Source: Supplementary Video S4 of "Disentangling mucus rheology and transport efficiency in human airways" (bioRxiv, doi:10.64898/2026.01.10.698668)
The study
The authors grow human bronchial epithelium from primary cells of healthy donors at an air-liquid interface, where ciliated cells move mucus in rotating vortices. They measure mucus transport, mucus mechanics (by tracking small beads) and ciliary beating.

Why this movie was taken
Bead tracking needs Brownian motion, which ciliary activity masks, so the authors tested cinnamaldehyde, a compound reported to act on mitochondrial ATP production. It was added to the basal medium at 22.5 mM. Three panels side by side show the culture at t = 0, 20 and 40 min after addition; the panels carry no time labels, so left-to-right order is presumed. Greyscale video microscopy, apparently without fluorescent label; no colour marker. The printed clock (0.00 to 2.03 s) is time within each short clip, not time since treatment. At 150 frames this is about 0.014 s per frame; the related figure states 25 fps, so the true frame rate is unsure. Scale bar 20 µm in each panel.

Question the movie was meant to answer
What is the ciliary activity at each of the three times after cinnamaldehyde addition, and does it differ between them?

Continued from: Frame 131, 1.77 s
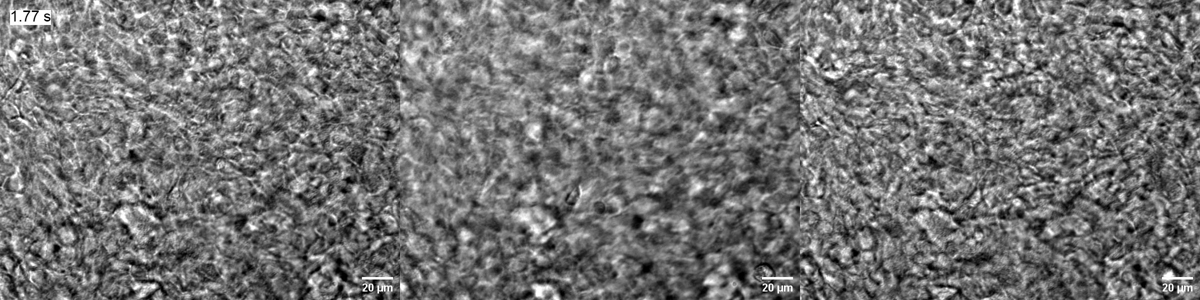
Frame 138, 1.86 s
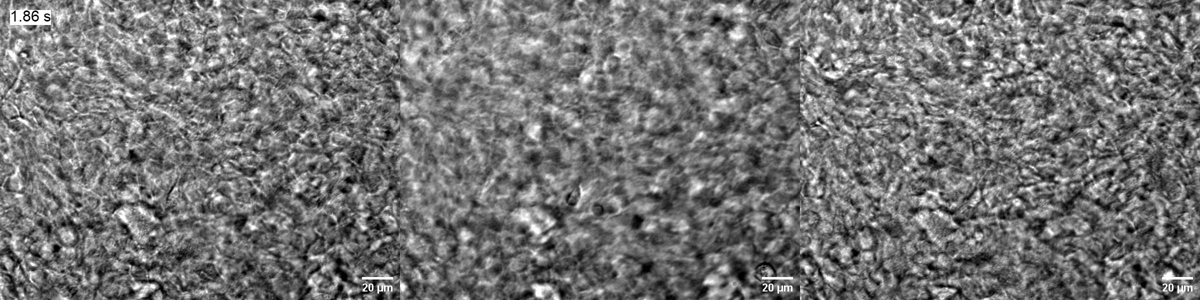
Cilia in the presumed t = 0 epithelium deliver a quick return stroke here, followed by a pause. The round body stays near its limit until about 1.78 s, as its centre brightens and shrinks to a spot. It then travels roughly 3 to 4 µm by 1.82 s and holds that position, as a paler ring, through 1.86 s, while the cell outlines and bright spots around it stay fixed. The focus change suggests that it also tilts or changes height. This is the way back from the swing that ended at about 1.76 s, and the arrival comes 0.2 s after the one near 1.65 s, so the rate stays a little over 5 per second by the clock.

In the presumed 20 min state, the round particle completes its move to the other end and rests there as a dark spot through 1.86 s, with its neighbours in place, near the time expected from a cycle of about a third of a second. The 40 min state shows no resolvable motion.

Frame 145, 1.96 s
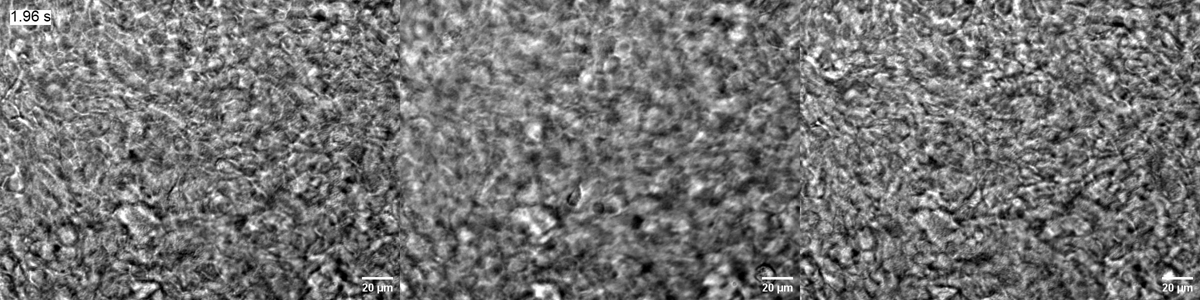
Cilia in the presumed t = 0 epithelium carry the round body through one more outward stroke. It rests until about 1.88 s, then moves 3 to 4 µm to its far limit by 1.93 to 1.95 s, taking on the broad, mottled outline seen at that end before, while the dark cell and the bright spot hold their places. The limit falls about 0.18 s after the one near 1.76 s, so dyneins are still drawing on ATP at an unchanged pace. Fine striations around it keep changing without an obvious common direction.

In the presumed 20 min state, the round particle rests dark at one end of its swing until about 1.93 s and begins to move back by 1.96 s, while the cells around it stay fixed. This is the resting phase of the slow beat. The 40 min state shows no resolvable motion, still favouring near-arrest.

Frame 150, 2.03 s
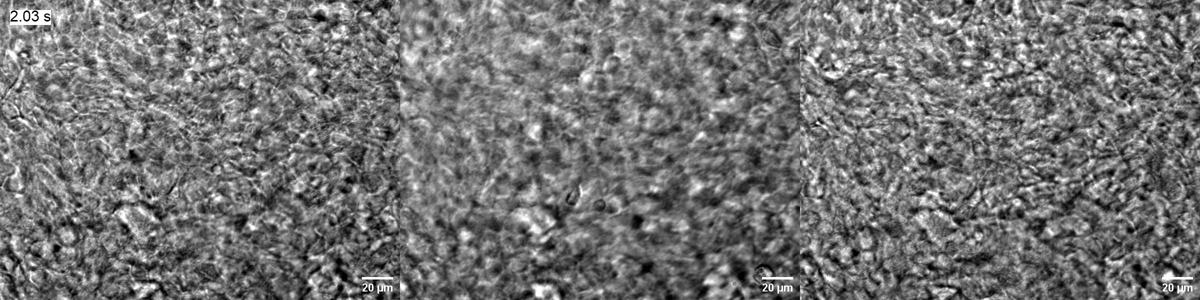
Cilia in the presumed t = 0 epithelium still drive strokes as the clip ends. The round body travels back about 3 µm by 2.00 s, its centre brightening on the way, then stays there as a paler ring through 2.03 s. The dark cell, the bright cell and the thin borders keep their places. It has reached its far limit eleven times between about 0.04 and 1.93 s, a mean cycle of 0.19 s, or 5.3 beats per second by the clock and about 1.8 at 25 fps.

In the presumed 20 min state, the round particle moves back and pales by 2.03 s, closing about six cycles of roughly a third of a second: close to 3 beats per second, or 1 at 25 fps. The 40 min state shows no resolvable motion.

Over the whole clip, t = 0 beats fastest, 20 min beats more slowly but still over most of the surface, and 40 min is nearly arrested. Dyneins starved of ATP would explain this, but so could other toxicity at 22.5 mM, and neither ATP nor recovery is tested here.

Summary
In a human airway epithelium, ciliated cells spend ATP on axonemal dyneins that bend cilia and push mucus. Here the same patch of cell sheet stayed in place in all three states, so local movement above it is the evidence for beating.

In the presumed t = 0 state, fine apical texture kept changing over about four fifths of the field, mostly at 5 to 6 cycles per second by the clock. A round body on the surface swung 2 to 5 µm and reached the same limit eleven times from 0.04 to 1.93 s, a mean cycle of 0.19 s, or 5.3 beats per second (about 1.8 at 25 fps).

In the presumed 20 min state, beating was slower but still widespread: about four fifths of the field oscillated, mostly at about 3 to 4 cycles per second (1 to 1.5 at 25 fps). A round particle there swung about 3 µm once every third of a second or so, from the first moment to the last, and the sharp-edged body beside it rocked at a similar pace. In the presumed 40 min state, less than 1% of the field oscillated at ciliary rates. A slight shared tremor of well under 0.1 µm moves the whole image together and is not beating.

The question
The movie answers it well for activity, less well for cause. Cilia beat at about 5 per second at t = 0, at about 3 to 4 per second over most of the surface at 20 min, and hardly at all at 40 min. The clearest evidence is the spacing of the strokes: limits near 0.04, 0.22, 0.41 and 0.60 s at t = 0, against 0.16, 0.53, 0.87 and 1.23 s at 20 min, and an unchanged pattern at 40 min. The slowing therefore precedes the arrest. Stroke size at 20 min cannot be compared safely, because that state is blurred. Panel order is presumed, and the frame rate is unsure, although the ratio of rates between states does not depend on it if the three clips were filmed alike. About 2 s cannot exclude very slow beating. Reduced ATP supply to dyneins would explain the sequence, but ATP was not measured, and no vehicle control, replicate or washout is shown, so cause and reversibility stay open.

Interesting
First, the cilia at 20 min slowed by roughly 40% almost everywhere instead of stopping cell by cell, and the beat was slower in one half of the field (about 3 per second) than in the other (about 4). Falling ATP shared by all cells would do this, with local differences in supply or drug entry. Confidence is high for the slowing, low for the cause. Imaging ATP and beat rate cell by cell during treatment could test it.

Second, the round particle at 20 min crept about 4 µm sideways during the clip while swinging, roughly 2 to 3 µm per second by the clock, whereas the body at t = 0 swung about one place. Slow strokes may still move mucus a little, or this particle may only be less tethered. Confidence is moderate for the creep, low for the meaning. Tracking many beads at each time would separate these.

Third, at 40 min scattered specks covering about 2% of the field changed slowly and without rhythm, and one patch a few micrometres wide near the margin still flickered at about 3 per second. The specks may be particles in Brownian motion, which is what bead tracking needs, and the patch a last beating cell. Confidence is low for both. Longer recordings with beads of known size would show whether their spread is purely thermal.

